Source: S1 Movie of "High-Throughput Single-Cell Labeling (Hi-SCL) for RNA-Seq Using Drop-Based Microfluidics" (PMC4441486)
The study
The authors develop a drop-based microfluidic method in which cells are enclosed in aqueous drops in oil, lysed, and merged with drops carrying DNA barcodes, so that RNA can be traced to its cell of origin after sequencing.

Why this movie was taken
It documents the first step, cell encapsulation. Mouse embryonic stem cells (line V6.5), dissociated with trypsin and suspended in PBS, are injected into a PDMS co-flow drop maker that has separate inlets for the cell suspension and a lysis buffer containing Triton X-100; the carrier is fluorinated oil with surfactant. Typical settings are 1.8 mL/h for oil and 250 µL/h for each aqueous phase, for drops about 50 µm across. It is a single greyscale high-speed camera view with no fluorescent marker described. The printed clock runs from -2121.1 to -2056.6 ms at 4641 frames per second, about 0.215 ms per frame. No scale bar is shown.

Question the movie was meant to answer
How do the cells and liquids behave as they pass through the drop maker, and how are cells distributed among the drops?

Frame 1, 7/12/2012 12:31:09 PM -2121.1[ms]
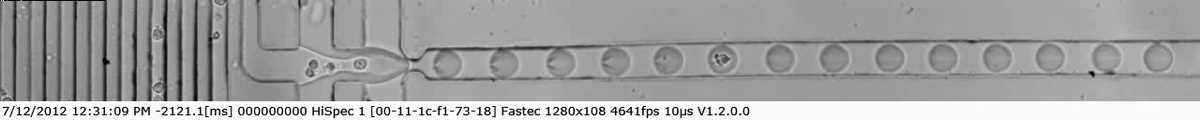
The system is a stream of mouse embryonic stem cells being divided into separate aqueous compartments. Trypsin has freed the cells from neighbours and substrate, leaving them rounded in PBS. Triton X-100 lysis buffer enters from both sides and squeezes their suspension into a narrow central stream with a visible edge; fluorinated oil then pinches the joined liquids into drops, and surfactant keeps the drops from fusing. In laminar co-flow the two liquids mix mainly by diffusion, so each cell should meet most of its detergent only once enclosed. Lysis then releases RNA inside that cell's own drop. Independently arriving cells should load drops roughly at random (Poisson), so dilution leaves most drops empty and few with two cells. The movie tests whether cells do arrive singly and intact.

Drop-making is already steady: about 14 similar, evenly spaced drops fill the outlet. Only one clearly holds cellular material, a granular body that could be one cell or a small clump. Several cells sit close together in the squeezed stream before the nozzle, and others lie upstream among the parallel channels. Dark wedges in the newest drops, weaker downstream, are probably incompletely mixed buffers. At the typical flows, roughly 2,000 drops form per second, so a drop crosses this view in about 7 ms. HeLa cells took seconds to lyse fully in 1% Triton X-100 (PMC3279217), so complete lysis here is unlikely.

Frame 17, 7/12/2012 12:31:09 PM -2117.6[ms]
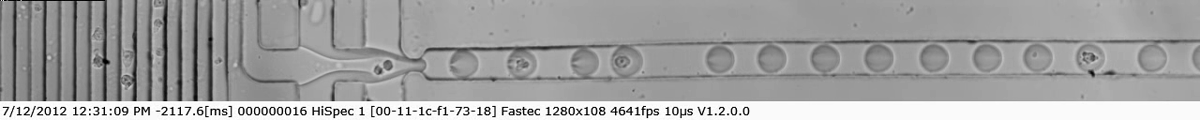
The aqueous jet encloses two stem cells one at a time. Of six new drops, one holds a rounded cell and another a knobbly granular body, with an empty drop between them. They started close together, but liquid accelerating into the constriction spread them apart. The second already looked knobbly before the nozzle, so detergent need not be the cause; neither has obviously lysed.

The first cell's drop pinched off about 0.2 ms late and looks slightly enlarged, leaving a wide gap ahead. It also travels more slowly, so the next drop is closing in; probably the larger drop drags more against the walls. Cells in the feed lanes slowed to about half speed roughly a millisecond before that pinch-off, so a brief fall in supply could explain the delay as well as a cell obstructing the neck.

Two cells nearing the orifice have stayed in contact, rotating into line with flow, perhaps an incompletely dissociated doublet that would break random loading. The older lobed body keeps its shape, favouring a clump; the drop behind it carries a small particle, perhaps debris. Upstream, cells move in opposite directions in neighbouring lanes, so my "parallel channels" are probably one winding channel.

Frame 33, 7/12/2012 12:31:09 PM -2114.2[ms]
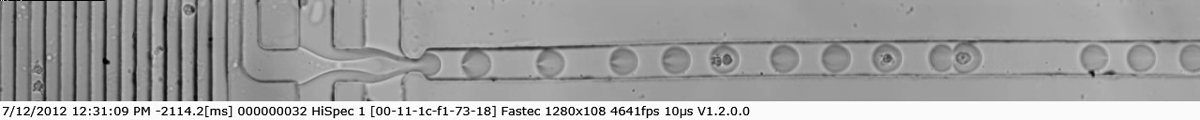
The nozzle puts two stem cells into one drop, the co-encapsulation that would mix two transcriptomes under one barcode. The accelerating liquid pulled the pair clearly apart in the neck, the leader already in the swelling drop while the other was still at the orifice, but pinch-off came only after both had passed. They now lie side by side with a gap between them, so my adhering doublet looks less likely; they may simply have arrived close together. One is smooth and compact, the other granular and knobbly, perhaps damaged or blebbing. Neither has visibly dissolved, nor have the cells enclosed earlier.

Their drop forms on time and is nearly normal in size. Of the four empty drops that follow, the last two each form about 0.16 ms late with no cell in the neck, just after the feed-lane cells slow to about a quarter of their usual speed and recover. A fall in supply is therefore a likelier cause of late pinch-off than a cell in the neck. The slow, enlarged drop has been caught by its empty follower; they overlap in view yet keep separate outlines, consistent with surfactant preventing fusion.

No cells remain in the chamber before the nozzle. Loading is clustered here, though this sample is too small to reject Poisson arrival.

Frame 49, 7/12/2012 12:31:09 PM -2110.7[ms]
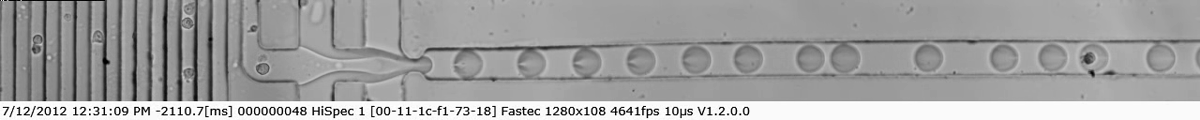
The nozzle now makes only empty compartments, because the last burst of cells has passed and the next has not reached the neck. About seven drops pinch off in 3.5 ms, matching roughly 2,000 per second, so 11 empty drops follow the two-cell drop. The gap may end soon: one rounded cell with a pale body beside it has just rounded the bend into the broad chamber, trailed by a small dark particle, with several more cells in a feed lane behind. Neighbouring lanes still run in opposite directions, supporting a single winding channel.

Inside their shared drop, the two cells have moved from side by side to overlapping near the rear, probably carried by internal circulation, which would also bring detergent to them faster than diffusion alone. The knobbly body ahead looks ragged and paler as it leaves. It was knobbly before enclosure, and drop outlines also lose contrast near the exit, so the paling need not mean membrane damage.

Two empty drops also close up, so uneven spacing does not require a cell. The earlier touching pair leaves view unfused.

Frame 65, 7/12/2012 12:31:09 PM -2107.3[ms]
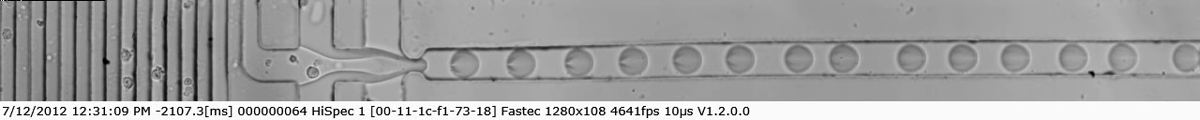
The nozzle continues to make empty compartments: seven more pinch off with no cell inside, extending the run behind the two-cell drop to 18. I expected the gap to close sooner, but the next stem cell is only now nearing the taper. Liquid slows in the broad chamber, so the cell moves several-fold slower than the finished drops and should accelerate sharply in the neck.

This cell keeps a crisp, round outline, as expected if laminar flow keeps most detergent away before enclosure. A small pale body stays beside it, possibly a bleb, cell fragment or smaller cell; a dark particle and another pale body follow. If these are fragments, they could carry RNA into a neighbouring drop.

The two-cell drop leaves with its contents still dense and ragged, so complete lysis has not occurred within view. The two closely spaced empty drops touch and exit unfused, further support for surfactant stabilisation. Upstream, cells still travel in loose pairs and groups, including one knobbly body, so loading will probably remain clustered.

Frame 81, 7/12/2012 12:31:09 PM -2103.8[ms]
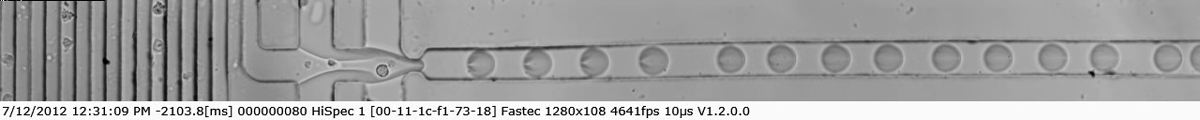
The nozzle keeps making empty compartments while the next stem cell travels down the squeezed stream to just short of the orifice: six more drops pinch off without a cell, extending the run to about 24. The cell roughly doubles its speed, but still moves several times slower than the drops, so the sharpest acceleration remains ahead in the neck.

The narrowing stream pulls followers away from the cell: the dark particle's lag more than doubles, which favours separate drops. The pale body instead stays beside the cell and will probably share its drop; it may be an attached bleb or a fragment carried at the same speed. The cell remains round and crisp, with no visible lysis, although lysis buffer already flows alongside.

Cells in the feed lanes slow together twice, to less than half speed. After the first slowdown begins, one empty drop forms about 0.16 ms late and the next somewhat late, while the cell is still upstream. As before, a pulse in supply precedes the irregular drops and no cell in the neck is needed. The second slowdown is too recent to judge. New cells enter as a close pair, so clustering persists.

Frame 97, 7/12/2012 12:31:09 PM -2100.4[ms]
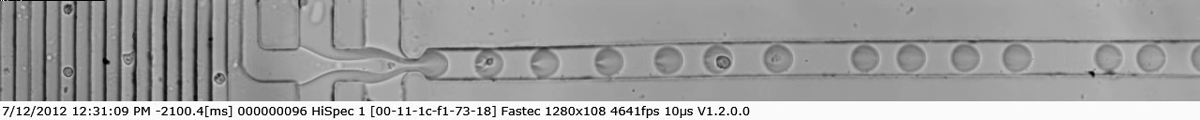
The nozzle encloses one intact-looking stem cell alone, ending a run of about 25 drops without a recognisable cell. The narrowing flow roughly triples the cell's speed at the neck, the sharp acceleration I expected. About 2 ms after enclosure the cell still has a dark, continuous, slightly lumpy outline, so neither stretching flow nor Triton X-100 has visibly dissolved it.

I was wrong that the pale body would share its drop: scattered pale granules appear in the drop just ahead, so it was probably a separate fragment or damaged cell that slipped ahead in faster flow. The dark particle enters the fourth drop behind the cell, with three empties between. If such debris carries RNA, it could give a barcode a transcriptome without a whole cell.

The granular drop pinches off late, leaving a wide gap ahead, but the cell's own drop follows with nearly normal spacing. Another pale body trails in the taper, while the next clear cell is only in the last feed lane, so more cell-free drops should follow.

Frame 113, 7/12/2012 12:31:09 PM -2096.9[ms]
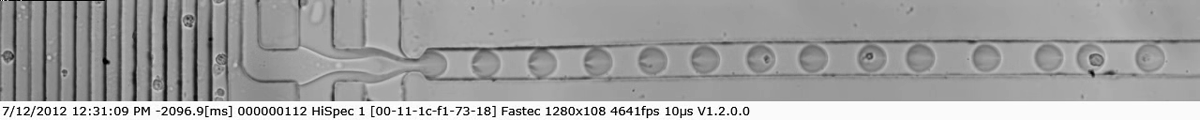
The nozzle is again making drops without an intact-looking cell, as expected, since no clear cell has entered the chamber. The pale body from the taper is enclosed alone, one empty drop behind the dark particle, and five drops without a recognisable body follow, one of them carrying a tiny moving speck. Enclosed, the pale body looks dark, granular and much smaller than the intact cell. The dark particle now resolves into a ring-like core with pale material attached, so "debris" may be too dismissive: both could be shrunken dying cells or large fragments that still carry RNA.

The single cell keeps a dark outline about 5 ms after enclosure, nearing the exit with no visible lysis. Buffer wedges still fade downstream, so its detergent exposure is probably still becoming uniform.

New drops are evenly spaced while feed-lane cells move steadily, which fits the link between supply surges and uneven drops. A close pair leaves the last lane toward the chamber, with another loose group behind, so loading should stay clustered.

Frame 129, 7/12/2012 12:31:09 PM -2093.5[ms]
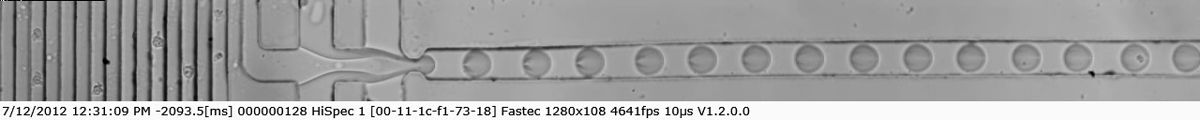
The nozzle makes only cell-free compartments again: seven more drops pinch off, so 12 now follow the granular body, one carrying a tiny speck.

The next cells have not yet reached the chamber. Behind the pair that left the last feed lane earlier, a loose train of four bodies has now followed, the first two almost touching, so this later burst could again put two cells in one drop.

Cells in neighbouring lanes slow together to roughly 60% of their earlier speed in the last millisecond, strengthening the case for a pulsed supply. Drop size and spacing barely change so far, but earlier late drops formed only after such a slowdown had begun, so this one is too recent to judge. If lysis buffer flow stays constant, such slowing could raise the detergent share per drop.

The single cell leaves about 6 ms after enclosure, its outline still continuous, so visible lysis must come later. The ring-like body also exits unchanged; the granular one looks paler, but drop outlines lose contrast there too, so tumbling or imaging is as likely as dissolution.

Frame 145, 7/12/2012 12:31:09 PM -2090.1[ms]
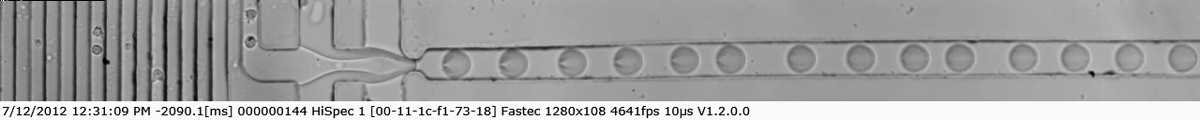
The nozzle fills another seven drops without a recognisable cell, extending the run behind the granular body to about 19, while the next stem cells turn out of the feed channel toward the chamber. They are the pair that left the last lane before the loose train: a smooth, dark-edged cell leads a more granular one with small bodies attached. They pass about 0.9 ms apart, nearly two drop periods, so I expect them in different drops, provided they follow similar streamlines. The risk of co-encapsulation depends on arrival interval rather than apparent closeness.

Upstream, another nearly touching pair keeps its spacing and would pass only about 0.5 ms apart, so it is likelier to share a drop or fill neighbours.

One drop pinches off late about a millisecond after the slowdown in the feed lanes, and regular spacing returns as the cells recover their speed. Drop timing thus follows the supply pulse with a short delay. At least one "empty" drop carries a tiny speck, perhaps cell debris.

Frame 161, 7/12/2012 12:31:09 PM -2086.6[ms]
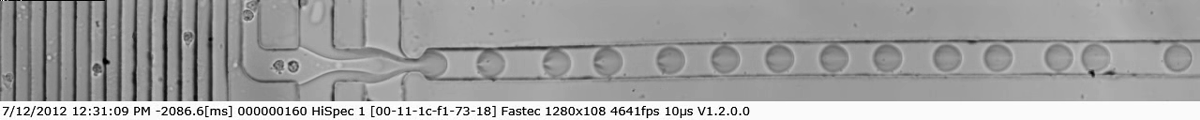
The leading stem-cell pair bunches as it crosses the broad chamber. The smooth leader and its granular follower turn toward the nozzle, their speed roughly halves, and the gap between them shrinks by almost half. They still pass about 1 ms apart, around two drop periods, because both slow alike. This supports my expectation of separate drops, though neither has been enclosed. Both remain compact, so lysis has not visibly begun.

The loose train is now appearing behind them, its first two bodies nearly touching as they approach the chamber. At entry speed they would pass only about 0.3–0.4 ms apart, making them likelier to share a drop.

Six more drops form without a recognisable cell, extending the run to about 25; some carry specks. Chamber cells slow and speed up in step with feed-lane cells, twice in these six drops, while finished drops keep a nearly constant speed. The slowdowns are rarer than pinch-offs, so they do not follow each drop's growth; a pulsed supply remains likelier. Three of the new drops form slightly late after them.

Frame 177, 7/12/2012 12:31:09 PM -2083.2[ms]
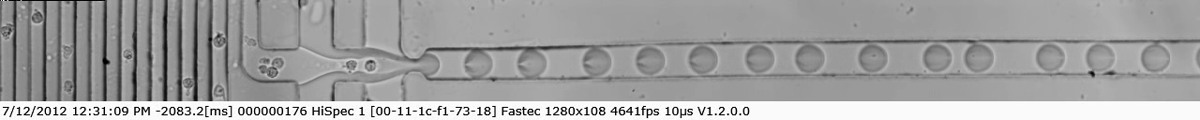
The nozzle is about to receive a crowded burst of stem cells, ending a long cell-free run. Seven more drops pinch off without a recognisable cell, making about 32, while the smooth leader and granular follower enter the taper. Both speed up as lysis buffer from the sides squeezes the cell stream, yet still move at roughly a quarter of the finished drops' speed, and neither shows visible lysis.

Acceleration widens their gap by about half, but they now pass a given point only about 0.6 ms apart. My estimate of two drop periods was too generous: with one drop forming about every 0.5 ms, neighbouring drops are likelier, and sharing is possible.

Behind them, the train's four bodies, one smaller, enter the chamber as a tight group. They shift relative to one another, suggesting loosely associated cells rather than a rigid clump. At their present speed all four would pass within about 1 ms, so at least two will probably share a drop. Two cells in the last lane are spaced widely enough for separate drops.

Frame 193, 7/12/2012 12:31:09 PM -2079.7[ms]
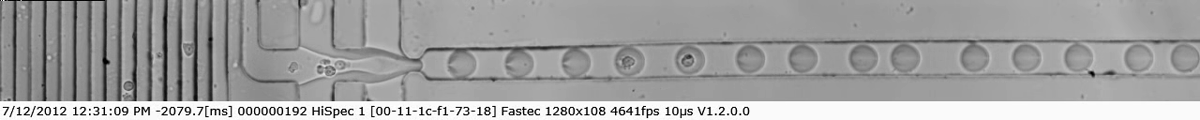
The nozzle places the two leading stem cells in separate, adjacent drops, ending a run of about 34 without a recognisable cell. The smooth leader is already in the swelling drop while its granular follower is still in the taper, so pinch-off falls between them. This bears out their roughly 0.6 ms arrival interval against a 0.5 ms drop period. Both drops form on time with nearly even spacing, further evidence that a cell in the neck need not disturb pinch-off.

Almost 2 ms later, neither cell has visibly lysed. The leader keeps a dark, compact outline. Small round bodies cluster behind the follower, perhaps blebs or fragments; it carried them before enclosure, so detergent need not be the cause.

Three drops without cells follow, one carrying a speck. The group of four reaches the taper, where accelerating flow begins to draw it out lengthwise. Its members would still pass within about 1 ms, so I still expect shared drops. The smaller pale body trails separately.

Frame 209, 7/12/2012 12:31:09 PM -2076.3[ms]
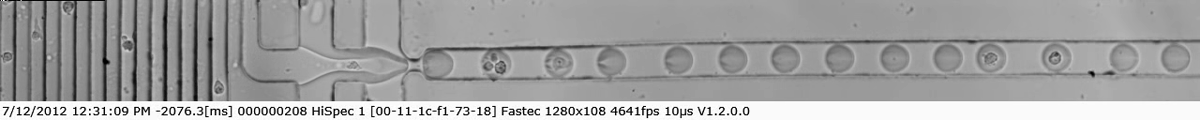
The nozzle packs three stem cells or cell-sized bodies into one drop, the worst co-encapsulation so far, which would put up to three transcriptomes under one barcode. Accelerating flow stretched the group of four enough for its leader to enter the preceding drop alone. Its followers queued through the neck, the darkest already in the swelling drop while another was behind the orifice, and pinch-off came only after all three. They now lie slightly apart, so they were probably loosely associated rather than firmly bound.

The leader's drop holds a pale ring with a dark core amid wispy material. This cell was already pale in the taper, so earlier damage, perhaps worsened by neck shear, is likelier than detergent lysis within a millisecond. The two cells enclosed about 5 ms ago keep their outlines.

Both new cell-bearing drops lack the crisp buffer wedges of the empty drop ahead, so passing cells probably stir the two buffers together. Seven drops without a recognisable cell preceded this burst. The trailing pale body is now in the taper and will probably travel alone.

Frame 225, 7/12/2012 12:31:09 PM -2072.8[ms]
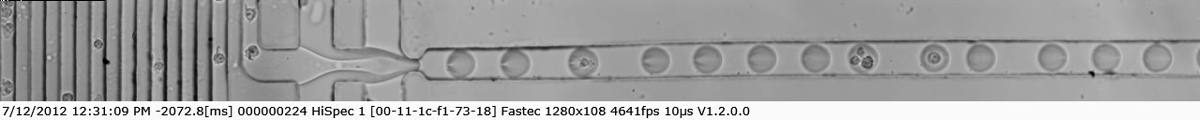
The nozzle encloses the trailing pale body alone, as expected, after four drops without a recognisable cell; two more follow. It resolves into a granular core with several small vesicle-like bodies, so it is probably a damaged cell or apoptotic remnant. Buffer wedges persist behind it, so my stirring explanation cannot apply to every enclosed body.

The three co-encapsulated bodies stay separate and sharply outlined about 4 ms after enclosure, one distinctly knobbly, with no visible dissolution. In the drop ahead, the wisps fade while the ring and dark core persist; I probably mistook swirling buffer for cell material.

Cells in several feed lanes slow to nearly half speed, then recover, and the pale body slows with them despite the narrowing stream. Its drop and the next then form about 0.1 ms late, again linking flow pulses to drop timing.

Two compact cells now approach the chamber about 1.7 ms apart, over three drop periods, so they should load separately.

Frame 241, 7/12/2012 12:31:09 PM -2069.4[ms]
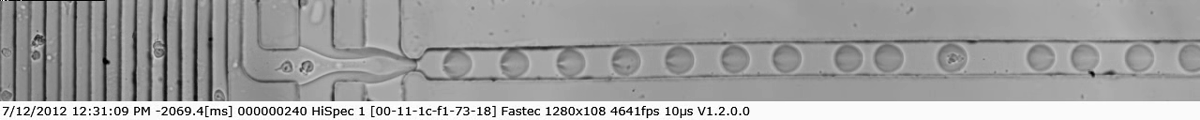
The nozzle makes seven more drops without a recognisable cell, bringing the run behind the granular remnant to nine; one carries a speck, possibly a cell fragment.

Two stem cells round the bend toward the nozzle, slowing in the broad chamber. They now pass about 1.2 ms apart, less than the 1.7 ms judged upstream, which would place them two or three drop periods apart. Separate drops remain likely, although acceleration at the taper is still ahead. The leader is dark and knobbly, possibly more than one body, while its paler follower has a pointed tail, perhaps attached debris or a bleb.

The three co-encapsulated bodies leave about 7 ms after enclosure, still distinct and dark-edged. The pale ringed body ahead exits smooth and translucent around its dark granules, consistent with a swollen, permeabilised cell, though its earlier pallor leaves the cause uncertain. The remnant's granules remain clustered rather than dispersing.

Upstream, a touching pair and another compact group keep together as they travel, so further multiple loading is likely.

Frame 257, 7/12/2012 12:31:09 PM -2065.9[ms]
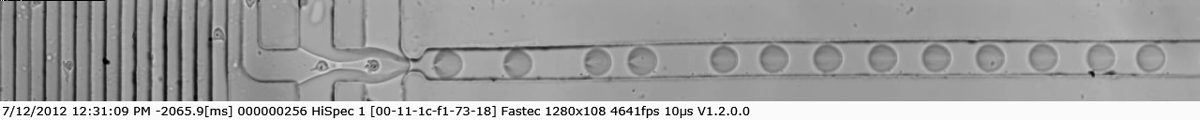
The nozzle produces six more drops without a recognisable cell, extending the run to 15, while flow separates the next two stem cells before either is enclosed. The leader roughly doubles its speed in the taper while the follower lingers in the broad chamber, so their gap more than doubles. The follower reaches the leader's earlier position about 2.2 ms later, longer than the 1.2 ms I judged before, because the whole stream has slowed; they may load about four drops apart. The leader's knobbly parts stay together, favouring one cell or an adherent clump. The follower keeps its tail.

Only six drops form instead of the usual seven, and three pinch off late. Feed-lane cells and the follower slow to about a quarter of their usual speed and surge together, and the slowing begins more than a millisecond before the first late drop. The pulse therefore comes first, which favours supply driving drop timing rather than the reverse. One late drop carries only a tiny speck.

The granular remnant leaves with its granules still clustered. Another tailed body appears upstream, so blebbed or damaged cells may recur in this suspension.

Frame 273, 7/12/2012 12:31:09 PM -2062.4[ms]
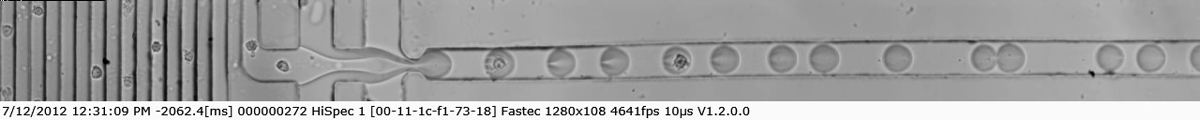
The nozzle loads two stem-cell bodies into separate drops, ending a run of about 17 without a recognisable cell. Two empty drops lie between them, so the second body arrived about 1.7 ms after the first, not my estimated 2.2 ms. The earlier pulse had probably held the follower back temporarily. Neither passage visibly delays pinch-off.

About 1.7 ms after enclosure, the knobbly leader is still a compact cluster of dark-edged, vesicle-like bodies. It looked knobbly beforehand, so a blebbing or apoptotic cell, or a tight clump, is likelier than rapid lysis. The follower keeps a ringed outline amid curved wisps, probably buffers it has stirred; its tail is no longer distinct.

Ahead, the late speck-bearing drop is caught by its follower; they overlap without visibly fusing, again consistent with surfactant protection.

A dark, tapered cell now slows in the chamber, with a granular body about 2 ms behind. At that interval they should load roughly four drops apart, although recent estimates have shifted as flow pulsed.

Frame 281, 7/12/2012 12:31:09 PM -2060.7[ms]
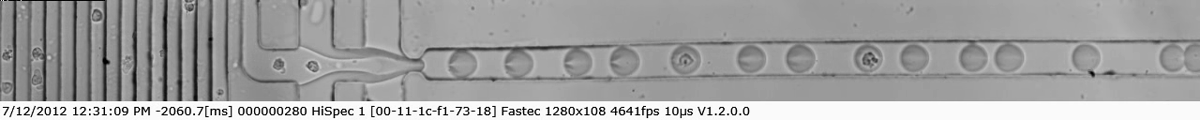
The nozzle has returned to cell-free compartments: four drops without a recognisable cell now follow the ringed body, while the next two stem cells cross the broad chamber at a slow, steady pace. The granular cell reaches the leader's earlier position almost 1.9 ms later, which supports my estimate of about four drops apart. The leader now looks rounder, so its tapered profile was probably one view of a tumbling, uneven cell.

Feed-lane cells move almost uniformly, yet spacing between the new drops still varies modestly and none forms markedly late. Supply pulses may explain larger delays, but smaller irregularity probably arises at the nozzle.

The knobbly body remains a tight cluster about 3.4 ms after enclosure, and the ringed one keeps its core, so neither visibly disperses. Sharp wedges in the new empty drops indicate that mixing is still incomplete. The overlapping drops reach the exit unfused. Upstream, a rounded cell travels closely ahead of an elongated, perhaps two-lobed body, so clustered loading may recur.

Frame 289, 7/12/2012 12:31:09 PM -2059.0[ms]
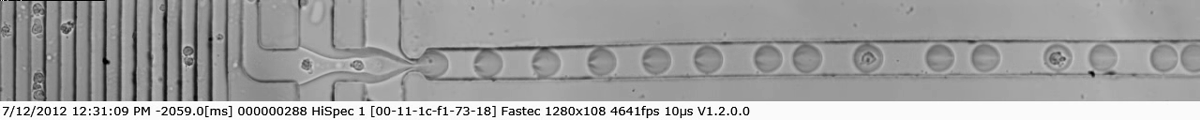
The nozzle adds three more cell-free compartments, making seven behind the ringed body. An eighth is swelling with a tiny particle that ran ahead of the next stem cell, so debris and whole cells again load separately.

That cell enters the taper and speeds up by roughly half while its granular follower lags, widening their gap by about half. In the last half millisecond the follower slows to around half speed, as do feed-lane cells, while the leader slows less because lysis buffer is squeezing its stream narrower. The follower should now trail by a little over 2 ms, so four or five drops apart is likelier than four. The three new drops remain evenly spaced, but the slowdown is too recent to test its effect on pinch-off.

About 5 ms after enclosure, the knobbly body's dark granules keep the same arrangement, so Triton X-100 has not visibly dispersed it. The ringed body also persists. A touching pair still travels together in a late feed lane, another candidate for shared loading.

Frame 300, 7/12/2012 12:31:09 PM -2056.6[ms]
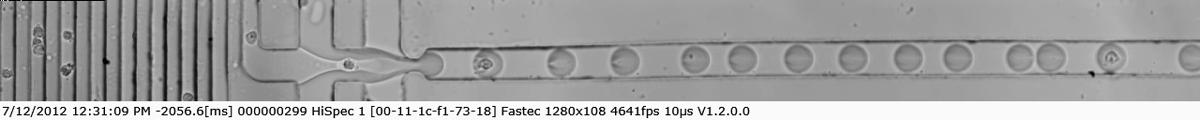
The nozzle encloses the leading stem cell alone, two empty drops behind the particle and after ten drops without a recognisable cell. About half a millisecond later the cell is still compact, dark and granular.

Cells in the feed lanes and chamber creep forward together, then roughly double their speed. During the slow phase only four drops pinch off in 2.4 ms, and their spacing widens by about a quarter while finished drops keep moving steadily. The feed slows about a millisecond before the first late drop pinches off, so a weaker aqueous supply that takes longer to fill each drop is the likeliest explanation.

The granular follower has not reached the leader's earlier position after 2.4 ms, so my estimate of just over 2 ms was too short. The surge may narrow that gap, but the cell remains unenclosed when the movie ends. Another rounded cell has entered the chamber.

The knobbly body leaves about 6 ms after enclosure undispersed, and the ringed body keeps its core. Overall, most drops are cell-free, loading comes in bursts, and complete lysis occurs beyond this view.

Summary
The device isolates mouse embryonic stem cells by squeezing their suspension between streams of lysis buffer and cutting the joined liquids into oil-separated drops. Cells slow in the broad chamber, then accelerate and spread apart through the neck. About 2,000 drops form per second, most of them cell-free. Two cells entered separate drops by -2117.6 ms, and two shared one by -2114.2 ms. A run of about 25 drops without a recognisable cell ended with a single cell by -2100.4 ms. After a small granular body (-2096.9 ms), about 34 more cell-free drops followed. Two cells then loaded adjacent drops (-2079.7 ms), and a burst put one body in one drop and three in the next (-2076.3 ms). A single body loaded near -2072.8 ms, two in separate drops by -2062.4 ms, and one more by -2056.6 ms. Enclosed cells left after about 6–7 ms without visibly dispersing. HeLa cells took seconds to lyse fully in 1% Triton X-100 (PMC3279217), so complete lysis must come later. Touching drops did not visibly fuse, consistent with surfactant protection.

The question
The movie answers this partly. It shows the liquids and cells clearly: aqueous streams pinch into fairly regular drops, and persistent buffer wedges indicate incomplete mixing (-2103.8, -2069.4 ms). The usual 0.50 ms drop period lengthens to as much as 0.70 ms after the cell feed slows, mostly with no cell in the neck. Cells usually load singly: 13 of about 134 drops received a cell or cell-sized body. Multiple loading still occurs, with two bodies together at -2114.2 ms and three at -2076.3 ms. Arrival interval relative to the drop period largely decides whether neighbours share a drop. Loading looks clustered, but 65 ms is too short for reliable occupancy rates. The movie cannot show RNA release, barcode merging or viability, and overlapping bodies may be miscounted.

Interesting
1. Stem cells arrive in loose groups. At this occupancy, random loading would produce a three-cell drop anywhere in the movie only about 3% of the time, yet one formed. The group was already together in the last feed lane. Residual adhesion or hydrodynamic grouping could explain this. I am moderately confident of clustering but unsure of cause. Count thousands of drops after straining, EDTA or altered feed channels.

2. Some bodies look granular, knobbly or ringed before or soon after enclosure (-2096.9, -2072.8 ms). They could be blebbing, dying or trypsin-damaged cells, supplying degraded or stray RNA. Several were already knobbly upstream of the nozzle, so detergent need not be the cause. I am fairly sure they differ from intact cells, but unsure of their identity. Annexin V and a viability dye, with detergent-free controls, would test this; sequencing fragment-bearing drops would test RNA content.

3. Feed-lane cells slow together, to as little as a quarter of normal speed, and drops form late about 0.6 ms afterwards (-2114.2, -2065.9, -2056.6 ms). Late empty drops are of normal size, and the lost filling time is no more than expected if only the cell stream weakens. If so, late drops carry extra lysis buffer, and each cell's detergent dose would vary. I am confident that the pulses precede the delays, but not of their origin; syringe pumps are known to produce such pressure pulses at low flow (PMC7231304). Record pressures and a dye in the lysis buffer, and compare syringe with pressure pumps.

